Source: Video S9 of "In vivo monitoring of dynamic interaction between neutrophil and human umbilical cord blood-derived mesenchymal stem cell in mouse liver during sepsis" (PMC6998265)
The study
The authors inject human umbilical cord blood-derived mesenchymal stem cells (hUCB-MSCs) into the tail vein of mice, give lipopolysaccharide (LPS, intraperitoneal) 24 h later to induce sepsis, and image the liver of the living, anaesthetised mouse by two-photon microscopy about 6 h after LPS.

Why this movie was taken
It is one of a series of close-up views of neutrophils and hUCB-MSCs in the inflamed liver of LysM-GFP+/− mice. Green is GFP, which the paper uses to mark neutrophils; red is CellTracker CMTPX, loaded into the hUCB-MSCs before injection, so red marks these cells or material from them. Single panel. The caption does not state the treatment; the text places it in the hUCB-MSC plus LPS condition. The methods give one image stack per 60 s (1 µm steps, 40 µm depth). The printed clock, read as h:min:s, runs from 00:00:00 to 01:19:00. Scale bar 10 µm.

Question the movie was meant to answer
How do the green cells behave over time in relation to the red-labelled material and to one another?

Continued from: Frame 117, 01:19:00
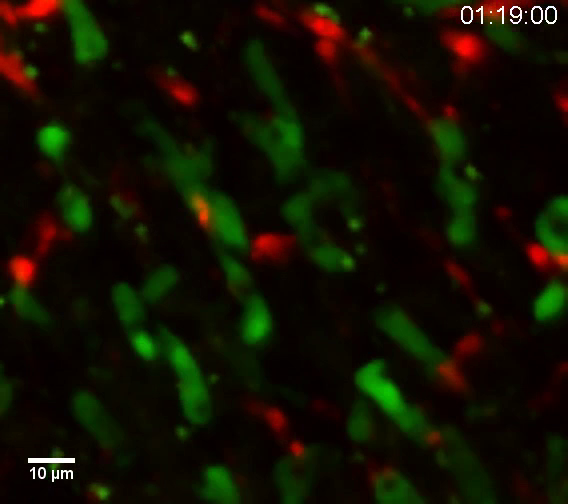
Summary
In LPS-inflamed mouse liver, LysM-GFP cells, mostly presumed neutrophils, crawl along narrow diagonal paths, probably sinusoids, among largely immobile CMTPX material. Their shape changes, usual speeds of about 3–6 µm/min and traffic in both directions favour active crawling over carriage by flow. An early pair forms at about 6 min and parts by 15 min.

At 17 min a CMTPX body enters the field already moving, and from about 19 min it trails one bright cell. That cell meets a neighbour at 24 min and they pass by 30 min. It meets another at 40 min, reverses from 44 min, then joins a compact group of probably three or more cells (50–59 min). Its cargo turns back at 56–59 min and the group breaks up by 62 min. The carrier then passes the large fixed body, rounds up by 71 min and makes a further contact at 73 min; a cell without CMTPX parts from it at 75 min. Its cargo repeatedly stretches, splits into spots and condenses. By 79 min, ownership of the cargo is uncertain. The area covered by GFP cells falls by about 40% in the first 12 min, then rises to nearly twice its starting value, but no sustained swarm forms.

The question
Partly answered. Neutrophils mostly touch CMTPX briefly and leave it in place; the large central body stays within about 1 µm of its place throughout, apart from whole-field drift, while losing over half its signal, probably by bleaching. One clear exception moves with CMTPX, keeps it while stretching (33 min) and apparently through two reversals (44–49 and 56–62 min). The pickup was never seen. Engulfment is plausible, and in marrow LysM-GFP cells have been seen to take up fragments of labelled human MSCs (PMC3625565), but here adhesion or overlap in depth remains possible. Neutrophils repeatedly pair, pass, cluster and separate; the largest gathering around the cargo, about 150 µm², disperses within minutes, whereas the swarm in the paper's Video S10 covers several hundred µm² and lasts over 80 min. Handover of cargo is unproven. The movie cannot show whether CMTPX marks living MSCs or debris. It holds no control, but in the paper's LPS-only movie GFP cells also stretch, crawl and clump, and in its MSC-only movie they are sparse and short, so LPS is probably enough to set off crawling and pairing.

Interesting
1. The mobile cargo changes from compact to strung-out and back (33, 43, 65, 67 min) and outlasts polarity reversals. It could be soft fragments in phagosomes, or material stuck to the surface. I am moderately confident it is held firmly, less so that it is inside. Membrane and phagosome markers with faster z-stacks, or correlative electron microscopy, could decide.

2. The carrier often slows, slips back or turns around contacts (40–49, 56–62 min) and speeds up after leaving the large fixed body (67 min). Contact may reset polarity, or vessel geometry may do so. Confidence is low, from one cell. Tracking many carriers and non-carriers with labelled vessels, with or without LTB4-receptor or integrin blockade, would test this.

3. Neutrophils repeatedly follow the same paths, sometimes in opposite directions (long strand, 16–37 min; file splitting, 59 min). This suggests sinusoids guide movement without one dominant chemoattractant direction. Confidence is moderate. A plasma or endothelial label and flow measurements could test it.

